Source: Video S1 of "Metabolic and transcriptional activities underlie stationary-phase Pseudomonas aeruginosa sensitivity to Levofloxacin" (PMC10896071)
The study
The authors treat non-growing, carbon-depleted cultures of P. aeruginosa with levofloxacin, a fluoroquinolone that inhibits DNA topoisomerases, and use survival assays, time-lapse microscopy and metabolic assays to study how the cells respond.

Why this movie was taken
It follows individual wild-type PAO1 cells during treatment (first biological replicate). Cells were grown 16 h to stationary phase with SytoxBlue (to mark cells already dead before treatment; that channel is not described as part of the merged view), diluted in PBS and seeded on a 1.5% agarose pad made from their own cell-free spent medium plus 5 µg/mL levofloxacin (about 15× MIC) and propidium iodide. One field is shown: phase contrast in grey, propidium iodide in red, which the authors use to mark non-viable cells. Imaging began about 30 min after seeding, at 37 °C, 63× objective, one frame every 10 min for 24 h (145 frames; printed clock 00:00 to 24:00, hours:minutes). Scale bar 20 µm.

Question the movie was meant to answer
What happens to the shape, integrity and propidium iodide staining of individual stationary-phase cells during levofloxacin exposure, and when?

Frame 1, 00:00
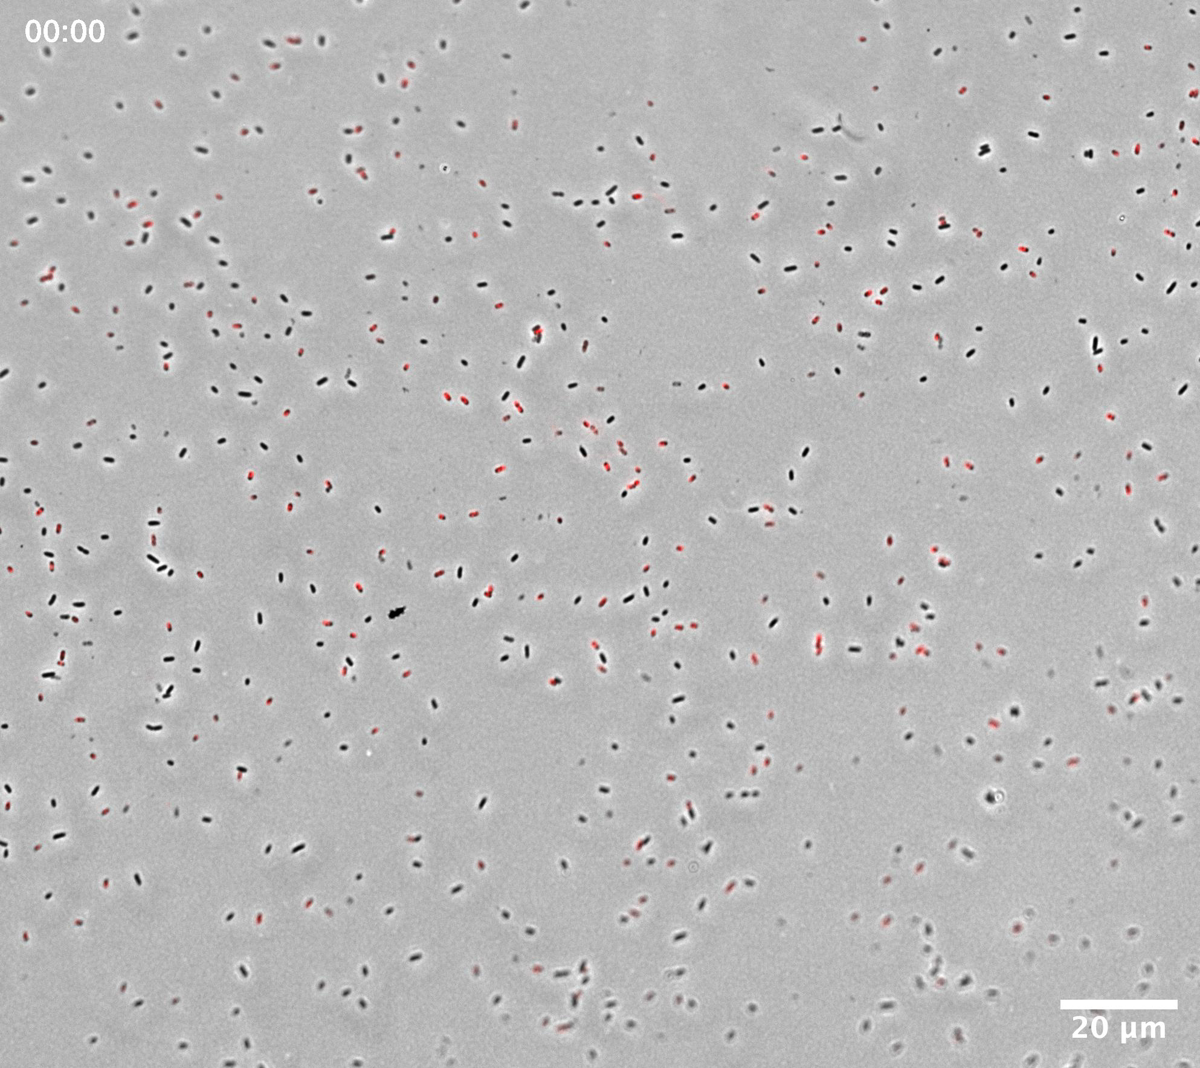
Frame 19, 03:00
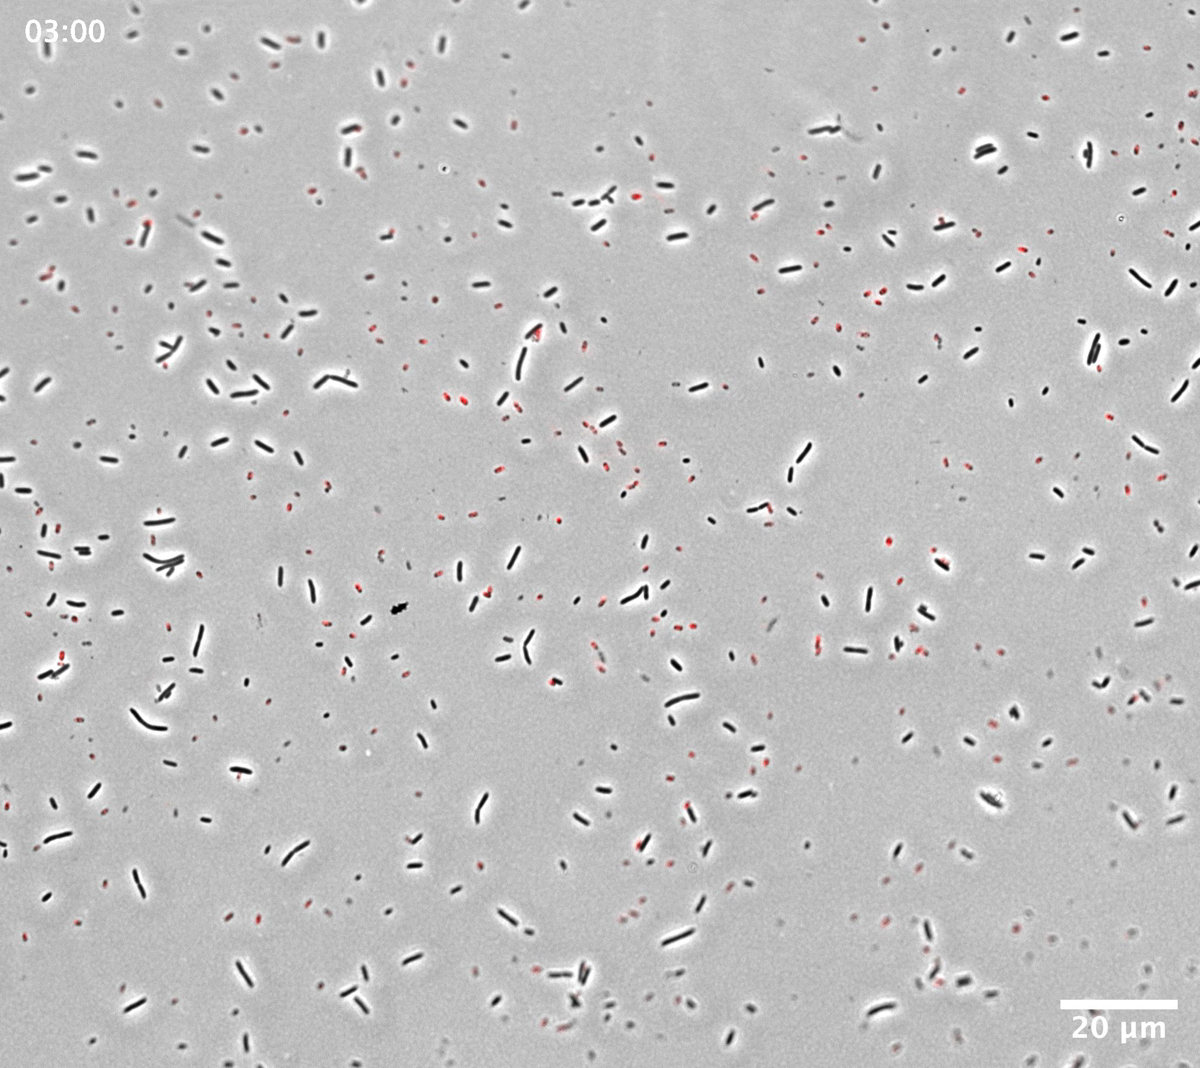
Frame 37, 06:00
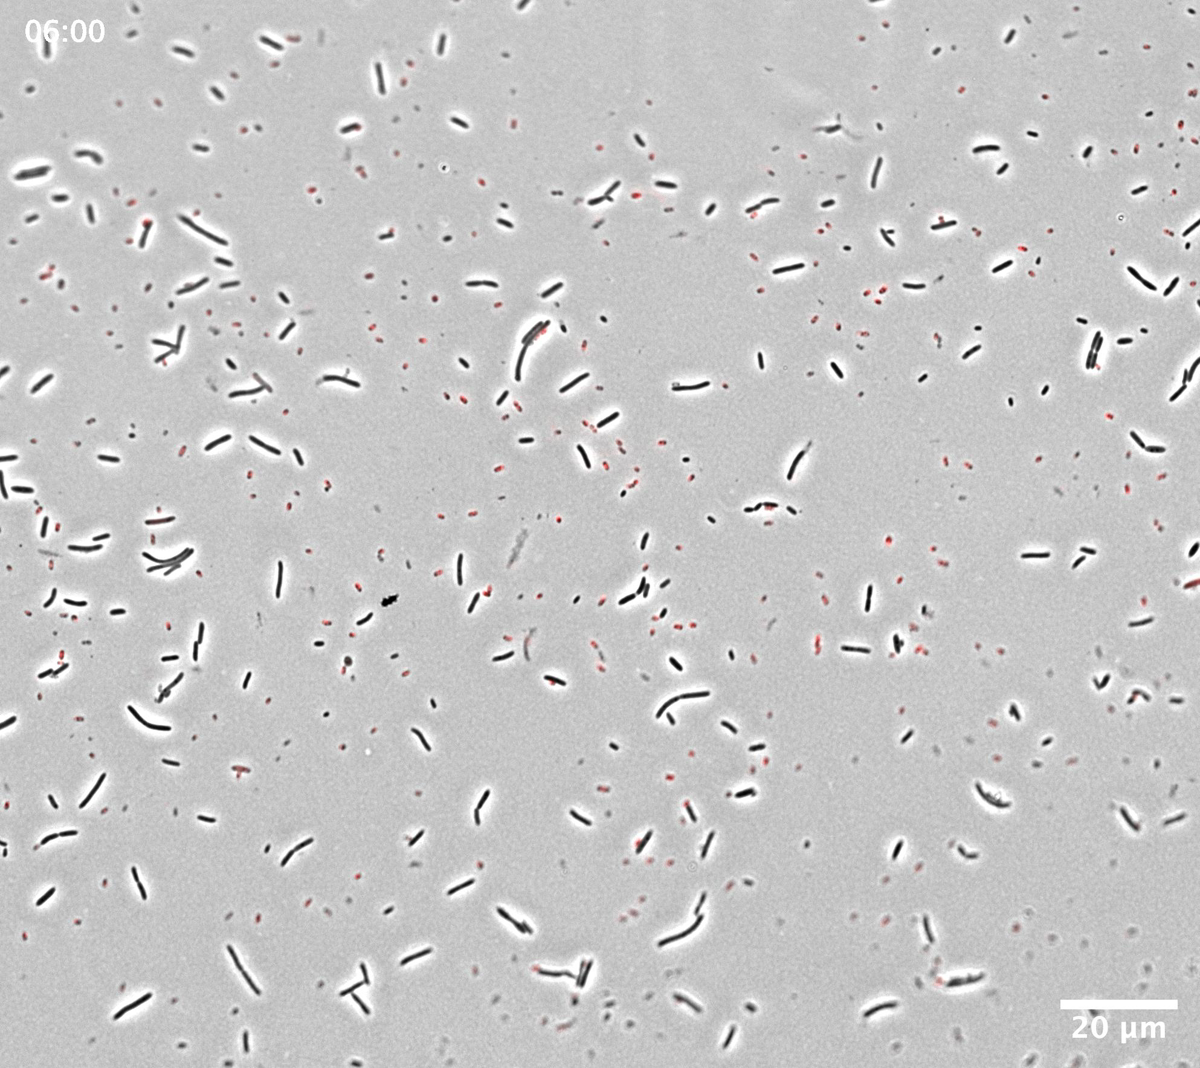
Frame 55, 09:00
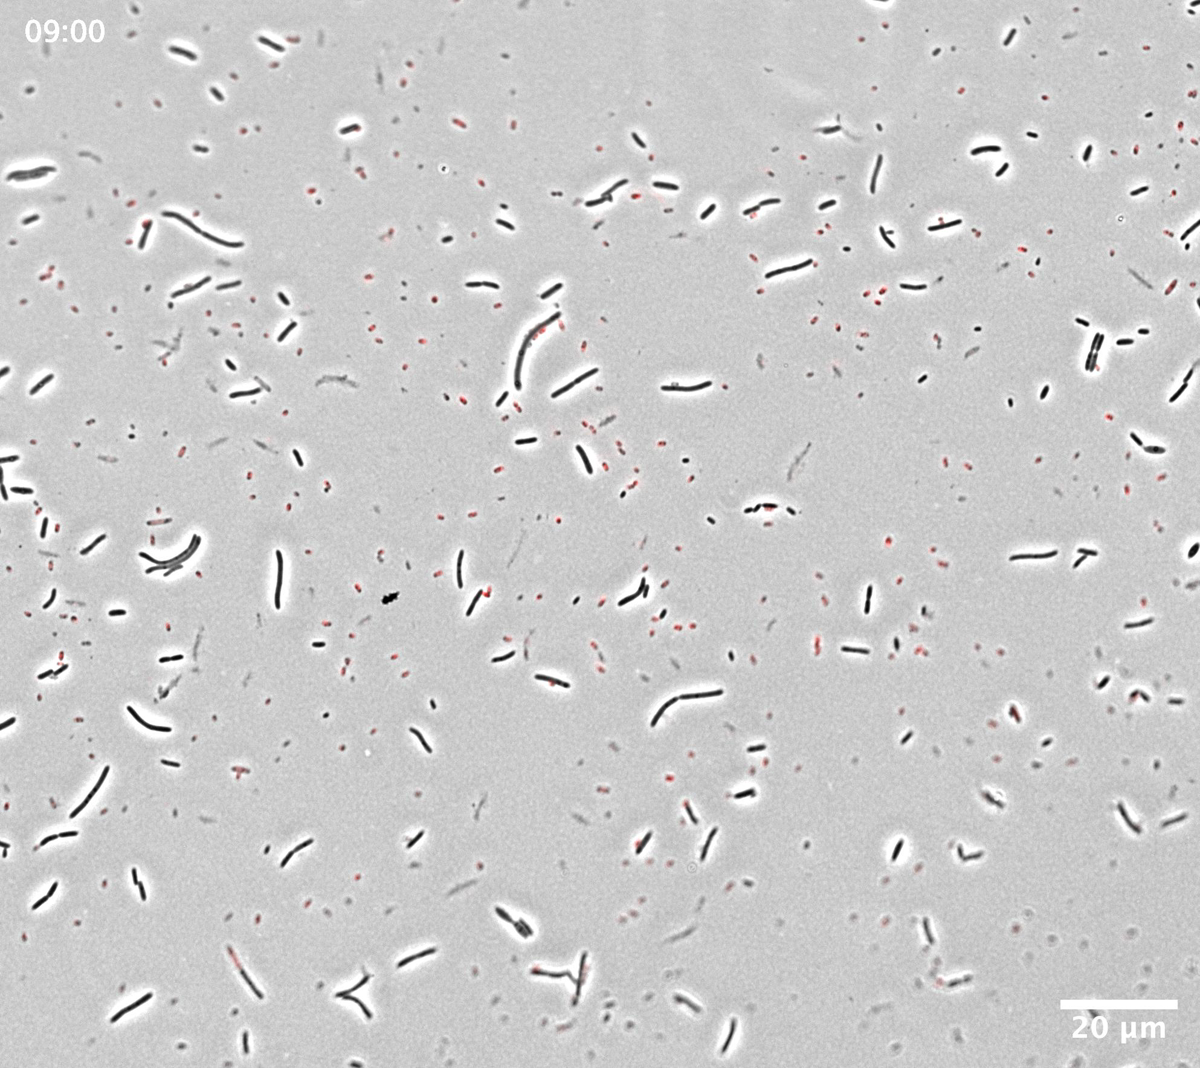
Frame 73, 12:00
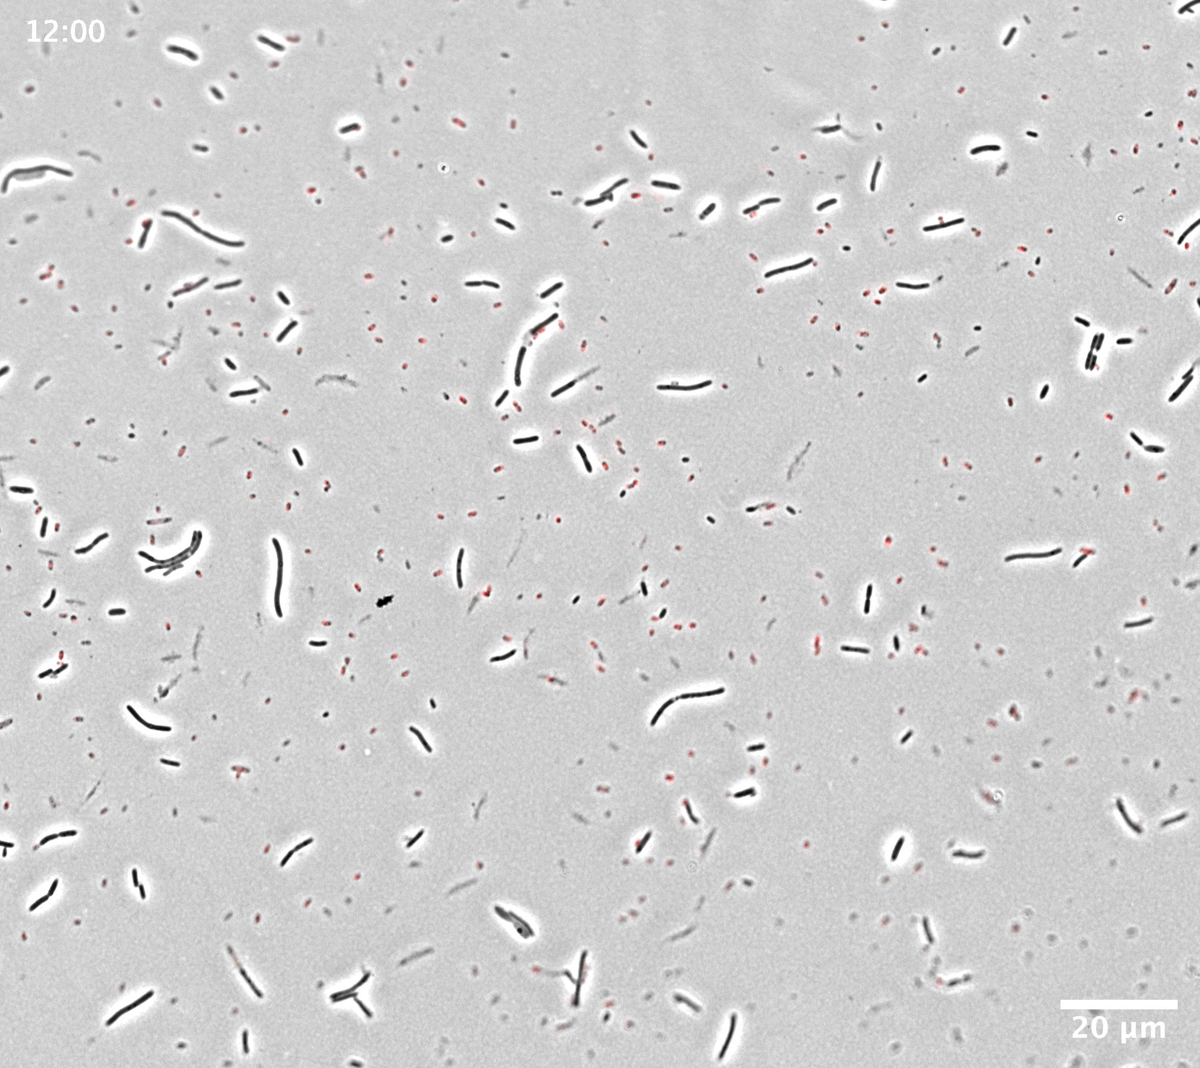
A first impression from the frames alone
Cells already dead at the start stay as compact stained bodies, whereas most cells that die on the pad are emptied. Seen: many small cells that admit propidium iodide at 00:00 are still compact, dye-positive objects at 24:00. Most initially dense cells that lose density on the pad become pale ghosts with little or no lasting stain. Inference: emptying is not passive decay of a dead cell. It probably needs turgor and recent metabolism or gene expression, such as making a phage-type endolysin, which cells dead beforehand cannot do. This would make dye-positive and burst cells reporters of different physiological states at death.

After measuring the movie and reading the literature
Leaky bacteria stay whole; growing ones often burst
In this movie none of 196 bacteria already leaking dye at the start turned into an empty shell over 24 h, whereas about half of the deaths among intact-looking cells did; the difference follows how the cell dies and not whether it was dead before the drug, and some dye-filled round cells in another movie still burst.

The causal claim cannot be tested in these files: there are no pre-killed cells, lys mutant, synthesis block or drug-free pad. What can be tested is the contrast and whether it follows prior death.

The first half is real. In Video S1, 196 cells were stained with propidium iodide at 00:00, and none became a ghost in 24 h. A detector flagged nine; eight were a growing neighbour bursting over the stained body and one thinned but stayed compact. The same detector fired in 115 of 172 dense cells. Stained cells also persisted in three other movies.

The second half is weaker. In S1, 76 of 138 classified deaths were emptied and unstained. In the second PAO1 replicate stained deaths outnumbered collapses, 65 to 30, and in PA14, 17 to 12. 'Most' does not generalise.

'Already dead' is not what separates the groups. The paper finds under 1% SytoxBlue-positive cells and concludes that the stained ones died within about 30 minutes on the pad. Cells that stained later in S1 also persisted: 0 of 49 collapsed an hour or more afterwards. But stain is not a bar to bursting. In S2 five of 85 were flagged; three are dye-filled round cells that deflated or burst. In the recA movie one of 21, a stained rod, paled abruptly while staying compact. Survivorship contributes as well: cells that burst before imaging cannot enter the stained class.

The idea that bursting is active is partly supported. Cells that became ghosts had enlarged 2.47-fold before the event, against 1.61-fold for stained cells (p=3e-7). This repeats in S2 and is weak in PA14 (p=0.017). Survivors enlarge too, so growth is not sufficient. Collapse was rare in the one recA movie opened, 2 of 71 against 90 of 186, although the paper's own Fig 3B plots a rising lysed fraction for PAO1 recA. RecA- and Lys-dependent explosive lysis, with long cells over-represented, is established in biofilms. That Lys, turgor or new synthesis explains the difference here is inference.

The source paper shows both fates and plots their fractions (Fig 2); supplementary Figs S3 and S4 could not be opened as images. What remains as new is small: single-cell counts, and growth biasing the route in PAO1. It is a new case of a known kind.

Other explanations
1. First reader's wording (cells dead before the pad cannot empty). For: 0/196. Against: the paper reports <1% SytoxBlue-positive, about 40% PI-positive, and concludes death in the ~30 min on the pad; cells that stained hours later also persisted, 0/49. The movie cannot separate drug, PBS dilution and drying as cause of early leakiness. 10%.
2. Survivorship: cells that burst before imaging are already ghosts, so the stained class holds only non-bursters. For: true by construction; Fig 2B plots about 11% lysed at time 0. Against as sole cause: does not explain 24 h without bursting, nor 0/49 on-pad stained cells. Contributes 40%; sole cause 10%.
3. Passive decay or dye wash-out. Against: ghost density falls in 1-2 frames, stained bodies persist >20 h. Slow fading of some stained cells (k159, k303) is compatible with it. As cause of ghosts 5%.
4. Artefact. Neighbours explain 8 of 9 flagged stained cells and contaminate stain classes in S2 and S3. Red clipping is small (R=255 in <2% of red pixels). Focus tilt affects counts. As cause of the contrast 5%.
5. Any pad stress, not levofloxacin. Untestable: no drug-free movie.

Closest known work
Nearest: PMC4834629 (explosive cell lysis, opened in passages). Same: ciprofloxacin-induced bursting of P. aeruginosa through round cells, none in recA mutant, Lys endolysin required, and many cells that rounded were longer than neighbours. Differs: biofilms; persistent leaky corpses not followed in passages read; round cells excluded the dead-cell dye until bursting, whereas some here are PI-filled first (and Fig 2A of the source).
PMC10896071 (source, opened): same movies, both fates, net fractions; no per-cell fate by stain.
PMC8609362 (opened in passages): subset of pyocin-expressing xerC cells burst; deleting holin and lysin blocked bursting and delayed, not prevented, death. Same idea that route and death separate; different trigger.
PMC12838390, PMC12413089 (opened, keyword passages): fluoroquinolone persistence; nothing on this contrast in those passages.
PMC8131026, PMC5007472: search results only, not opened.
Left as new: per-cell counts that initially stained cells do not collapse (0/196), and that in PAO1 on spent medium bursting cells had enlarged more than staining cells.

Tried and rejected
'Leaking always closes off bursting': tested in four movies and rejected as general because of S2 k93, k287, k308. Raw detector hits in stained cells: rejected as emptying after viewing montages. Post-event red as sole classifier: rejected for S2 and S3 because neighbour blur labels ghosts as stained (2 ghosts in a check against 30 collapses). 132 initially pale PI-negative objects: left out of the 172-cell count (out-of-focus cells and debris), though 45 that later became dense enter the growth comparison (217 cells). Slow density decline: not interpreted because display drifts. SytoxBlue status: not in the movie.

